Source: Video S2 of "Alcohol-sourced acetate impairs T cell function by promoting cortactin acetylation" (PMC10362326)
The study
The authors expose mouse and human T cells to acetate, the metabolite of alcohol, and examine the actin cytoskeleton, the actin-binding protein cortactin, migration and activation.

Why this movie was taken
To follow T cells in a three-dimensional environment. Human Jurkat T cells expressing red fluorescent mScarlet-H were kept in 5 mM sodium acetate for 48 h, mixed with Matrigel, set as a dome and imaged with acetate still present (Leica Thunder, 20x, z-stack of about 100 µm, time-lapses of 3-4 h). Cells were tracked with TrackMate and drawn with the VisualizeTracks plugin, so the frames show computed tracks, not cell images. Single panel: green lines are the axes of the 3D plot, with ticks labelled 50 and 100 (unit not printed); coloured lines are tracks. The blue-white-red colour code is not explained (possibly time). No clock; frame interval not stated.

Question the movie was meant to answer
How, and how far, do acetate-treated T cells move within a 3D matrix?

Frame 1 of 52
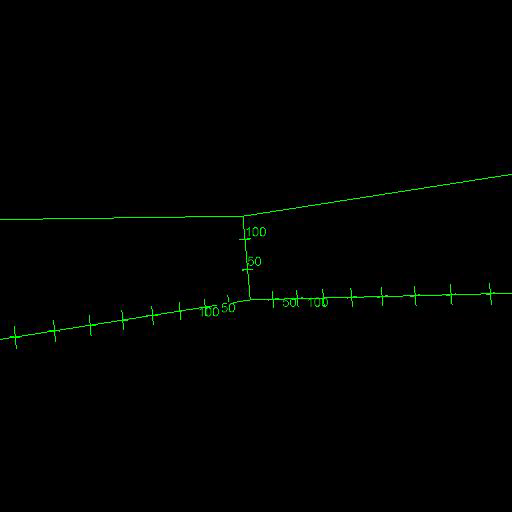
Human Jurkat T cells, a leukaemic line, are embedded in Matrigel, a gel rich in laminin and collagen IV, after 48 h in acetate and with acetate still present. In 3D, T cells generally crawl in an amoeboid way: Arp2/3-branched actin pushes out the front, actomyosin contraction squeezes the rear and nucleus through gaps, and adhesion is weak and brief. Cortactin binds Arp2/3 and stabilises actin branches. In other cells, acetylated cortactin binds F-actin less well, and acetate can be converted to acetyl-CoA, the donor for acetylation. Acetate could therefore plausibly alter protrusion, and the movie probes the outcome: how far, how straight and in which directions the cells travel. The background mentions no chemokine gradient, so there is no stated reason to expect a shared direction.

At this point the cells have no recorded path: the plotted volume holds only its axes, with the short one reaching somewhat past 100, which fits the roughly 100 µm imaged depth if the unit is µm. This is the baseline before displacement accumulates, and it does not mean that the gel is empty or the cells are immobile, because cell bodies are not drawn. Shape, actin and cortactin cannot be seen here; only movement will be.

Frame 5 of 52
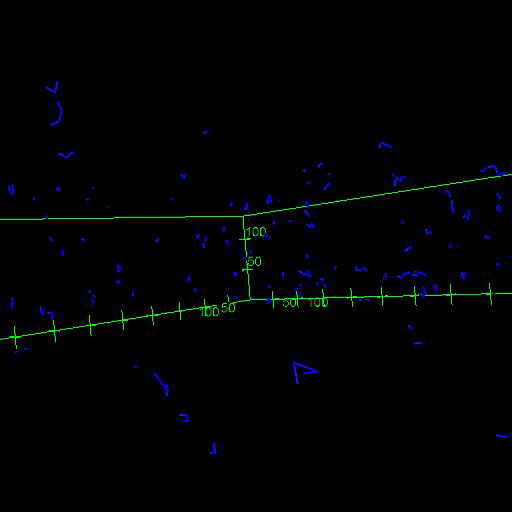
The acetate-treated T cells are now producing displacements throughout the gel, but most have barely left their starting points: many paths are still specks or short hooks. Such cells are probably extending protrusions or squirming in their pores without gaining enough traction to translocate, although small jitter in the computed positions would look similar. A minority step farther. One cell toward the viewer makes a stride, almost doubles back, then turns again, leaving an open triangle. Another makes one long step and then only short ones, as if it had stalled. The axes meet at the far corner of the volume, so paths drawn beyond the two back walls, whether near the top or the bottom face of the slab, are close to the viewer and look longer than they are.

The sharp turns suggest that fronts are short-lived and rebuilt elsewhere, although a tracking mislink could also create a corner. Headings differ between the larger strides, but a shared shift already lies beneath them: paths lengthen toward one side about five times as often as toward the other. Without a stated gradient, settling of the gel or stage drift is likelier than guided migration. Whether acetate causes this pattern needs the control. All paths share one colour this early, which is compatible with a time code.

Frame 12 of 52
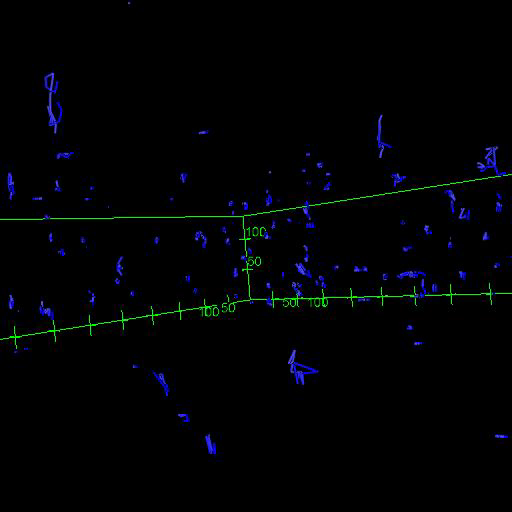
The T cells keep moving but mostly retrace their own ground, so path length grows faster than net displacement. Small paths have thickened into tangles near their origins, and the cell that seemed stalled has instead doubled back along its first stride. This fits cells that repeatedly lose and rebuild a front, or are held in tight pores, without sustained polarity.

A few range farther in bursts. Near the top face of the slab, toward the viewer, one path gains a long step, pauses, then lengthens again at both ends, so more than one cell may contribute. Elsewhere near that face, a long stroke runs from a looping path toward its neighbour: either a rapid run or a mislink.

Many strokes run roughly along the short, probably depth, axis. Coarser position estimates in depth could mimic such shuttling, so not all of it need be crawling. The newest segments have a different shade, strengthening the time-code reading. The shared shift slows but makes one clear step near frame 9, when many paths lengthen toward the same side at once. So sudden a step in many separate cells is more like stage or gel movement than crawling.

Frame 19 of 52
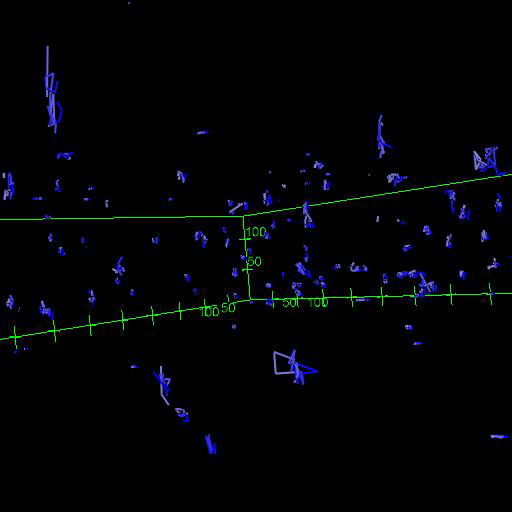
The T cells are still moving in bursts around small territories, and even the larger excursions tend to turn back. The nearby cell that drew the open triangle sets off on the opposite side of its tangle, turns sharply and comes back within a few frames. Such a loop would fit a front that forms, drives a short run and collapses before polarity stabilises, although linking errors could also draw it. The looping path near the top face repeats its strokes to and from its neighbour's ground, then gains one longer stroke along the probable depth axis and extends no farther; shuttling, mislinks or poor depth localisation could each explain it. Of two other nearby paths, the upper gains a run of two long steps that begins outside its tangle and passes through it, probably the same cell lost and found again.

Most other cells add only short, newer-shaded segments over old ground, so they keep jostling locally. A few short paths start only now, probably because cells entered the imaged depth or were newly detected. The nearest path gains nothing visible: its cell may have stalled, left the volume or been lost by the tracker. The shared shift takes another step around frames 15-17, again toward the same side.

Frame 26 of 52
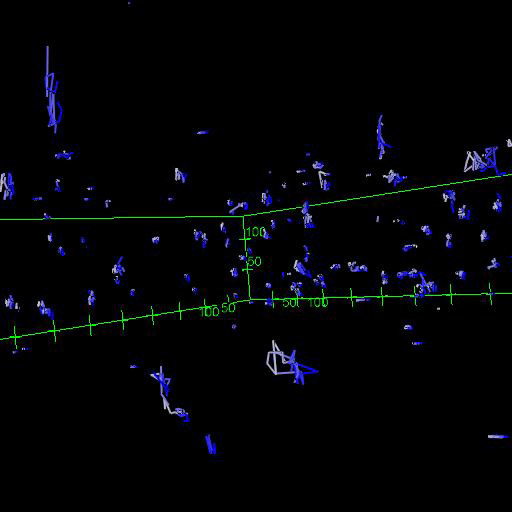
A few T cells now shift their territory while most keep jostling in place, so motility is strongly uneven across the population. A cell near the top face of the slab, at the edge of the plotted volume, is the clearest traveller: its newest zigzags lie beside its oldest, so reversals still add up to net displacement. Repeated protrusion in a loosely kept direction could do this, but it moves toward the same side as the shared shift, which steps forward again around frames 22-23, so part of its gain may be passive. The nearby triangle-drawing cell has instead left its tangle, circled next to it, then made a long stroke and turned back, as if polarity builds and collapses repeatedly. A previously quiet cell near the top face makes one sudden stride, then hooks back.

Of the two other nearby cells, the lower one steps out until its path touches the stroke its neighbour drew several frames earlier, then turns back. The neighbour itself was last drawn elsewhere, so the paths overlap in the plot without the cells having met or swapped identity.

The tall path near the top face and the nearest path gain nothing visible, making lost tracking or exit from the volume likelier than a pause, since even confined cells add jitter.

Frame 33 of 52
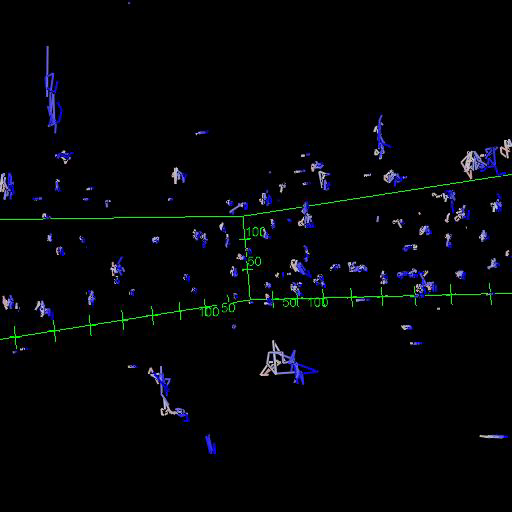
Most T cells keep reversing within small territories, while the slow shared shift carries on beneath their own motility. Several quiet cells draw short, nearly straight paths that lengthen toward the same side as before, and many tangles carry their newest segments there too. The shift advances around frames 27-28 and 30-31 and then pauses, in many cells together. Without a stated gradient, such common steps point to gel or stage drift rather than guided migration, so part of the traveller's net displacement is probably passive. That cell has stopped gaining ground and zigzags over its recent path.

Active crawling still rises above this shift. The triangle-drawing cell steps outward, turns sharply and comes back, while another cell on the traveller's side of the volume makes a brief run, longer than the shared steps, and then stalls; both fit short-lived polarity. In the nearby overlapping pair, fresh segments appear at two separate places, so two cells persist and their paths merely cross in the plot. The tall path near the top face and the nearest path still gain nothing, strengthening lost tracking or exit.

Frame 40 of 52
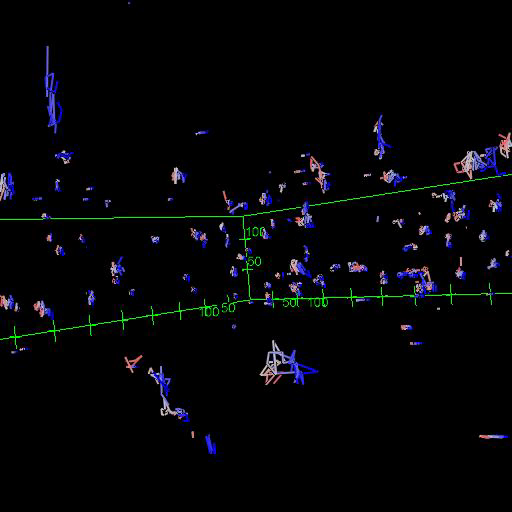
Individual T cells still move in short bursts, and new tracks show that the tracker's set of cells also changes. Next to the overlapping pair, a run of long strides with sharp reversals starts abruptly, as if a front formed and then kept relocating. It begins across the path of a cell that had only crept along with the shared shift, and that path goes on creeping separately, so a second cell newly in view is likelier than a quiet cell switching on. The pair itself gains only one tiny segment. The traveller advances again but bends its run into an almost closed loop, while the triangle-drawing cell steps out and returns, then makes fresh strokes. Polarity still seems to last only a few frames.

The shared shift has faltered: apart from a small step near frame 38, the straight near paths hardly lengthen, and many newest segments lie over older ones. A stall common to quiet cells favours gel or stage drift over guided migration. A short new track beside the silent nearest path may be that cell re-detected, supporting lost tracking.

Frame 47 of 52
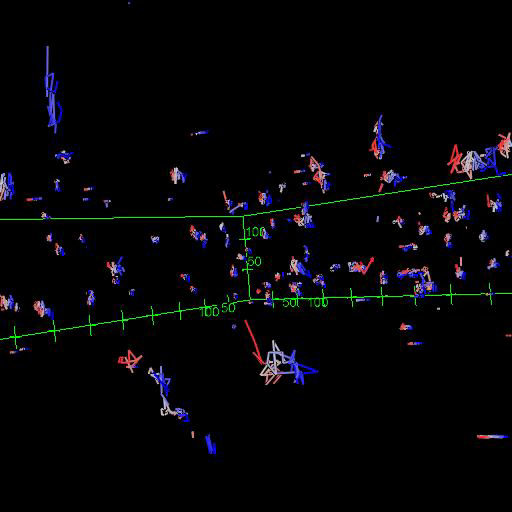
The T cells again show brief, individual bursts, and none turns its burst into sustained travel. From a tangle in mid-gel that had long stayed local, a short step and then one long stroke lead away, after which the cell only jitters at its new place. The old tangle gains a fresh segment meanwhile, so two cells probably share it and a mislink cannot be excluded. A quiet cell deeper in the gel takes one short sideways stride and stops, but in the same frame as the shared step, so it may be partly passive. The traveller adds sharp zigzags, mostly along the probable depth axis, with little further advance. Beside the triangle-drawing cell's tangle, a small back-and-forth is followed by the longest new stroke. This could be that cell repolarising, but it could also be a new track or a mislink. The star-shaped path next to the silent overlapping pair grows denser but hardly moves on, so that cell is active yet confined.

The shared shift has resumed, mainly in one step near frame 42: several quiet, straight paths lengthen toward the same side as before. Starting, faltering and resuming together still suggests gel or stage drift, and it adds net displacement that is not crawling.

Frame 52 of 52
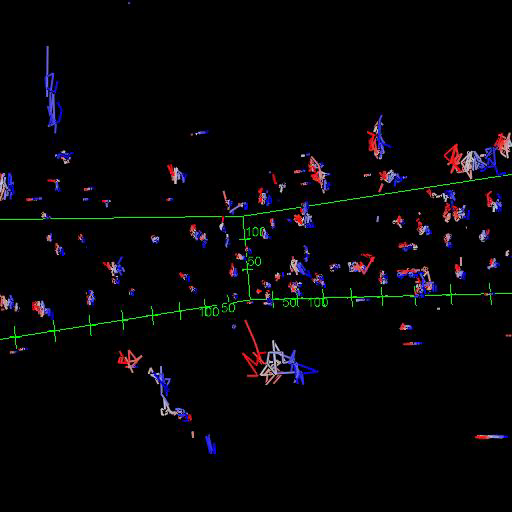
The acetate-treated T cells end the recording as they have behaved throughout: active, but poorly persistent. The mid-gel path that made a long stroke hooks over at its tip with a few short steps, leaving an open hook that does not regain the tangle. Beside the triangle-drawing cell's tangle, a fresh zigzag builds up, but it begins apart from the long stroke, so a second cell or a broken link is now likelier than one cell repolarising. The traveller still reverses sharply with little advance. These reversals fit actin-driven fronts that form and collapse before polarity stabilises.

The overlapping pair, which I called silent, gains a small new segment at one end, so at least one cell there probably paused or was briefly lost. Quiet straight paths and many tangles extend toward the same side once more, in one step near frame 49, so drift still inflates net displacement.

Overall, most cells stay local and a minority range farther in bursts. Whether acetate increases or reduces this motility requires drift-corrected comparison with the control.

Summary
Jurkat T cells in 3D Matrigel probably move by pushing out Arp2/3-branched actin, supported by cortactin, and squeezing the rear forward with actomyosin. The tracks report only the resulting displacement, not actin, cortactin or acetylation. No clock is shown, so times are frame numbers; if the movie spans one recording, it covers about 3-4 h.

Nothing is drawn at frame 1. By frames 5-12 most cells jostle near their origins while a few make strides and reverse. By frame 26 a cell near the top face of the slab and a cell near the viewer have shifted territory, through zigzags and loops. A slow shared shift runs under this from the first frames. It advances in steps common to many cells (near frames 3-5, 9, 15-17, 22, 27-31, 42 and 49) and nearly stops around frames 32-40, more like gel or stage drift than guidance. At frames 36-52 new bursts of long strides appear, then turn back or stall. Throughout, fronts probably form and collapse before polarity stabilises. Some tracks fall silent, probably lost or out of the volume.

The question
The movie answers this partly. It shows how acetate-treated cells move: intermittently, with sharp reversals and low persistence, most staying local and a minority ranging farther (frames 12, 26 and 52). How far can only be bounded. The axes meet at the far corner, so the paths that look longest lie close to the viewer and are enlarged. If all cells lie inside the plotted box, the traveller's whole path spans less than about 60 axis units across the line of sight and the triangle-drawing cell's less than about 50; movement along the line of sight, and the unit, remain unknown. The shared shift, at most about 11 units by the end in the longest straight near path, adds to net displacement, while mislinks, crossing paths and poor depth localisation could lengthen or break tracks. Speed cannot be given without the frame interval. The control, Video S1, also shows a stepwise shared shift, toward the opposite side in its own view, so raw net displacements in the two movies cannot be compared to say whether acetate changes motility.

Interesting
1. Motility is uneven, and bursts can start beside paths that had been quiet (star-shaped path, frame 36; mid-gel path, frame 45). Cells may alternate between confined and polarised states, or occupy different pores. Unevenness is fairly certain; switching by one cell is of low confidence, because in both places the quiet path goes on gaining segments, so a second cell or a mislink is likely. Test: image F-actin and matrix in individually verified cells, and compare dwell times with control.

2. Several cells leave short, nearly straight paths that mainly follow the shared shift. They may be non-motile, dying or tightly trapped, making crawling cells a smaller fraction than the track count suggests. Confidence is high for a shared shift, because many cells step in the same frames, and low for cell state. Test: add embedded beads and a viability dye, then subtract drift.

3. Several strong reversals run along the probable depth axis (tall path near the top face, frames 11-15; traveller, frames 44-48). Cells could be shuttling along channels in the gel, but axial localisation error is at least as likely. Confidence is low. Test: track fixed cells or beads, use finer z-steps, and image matrix structure.

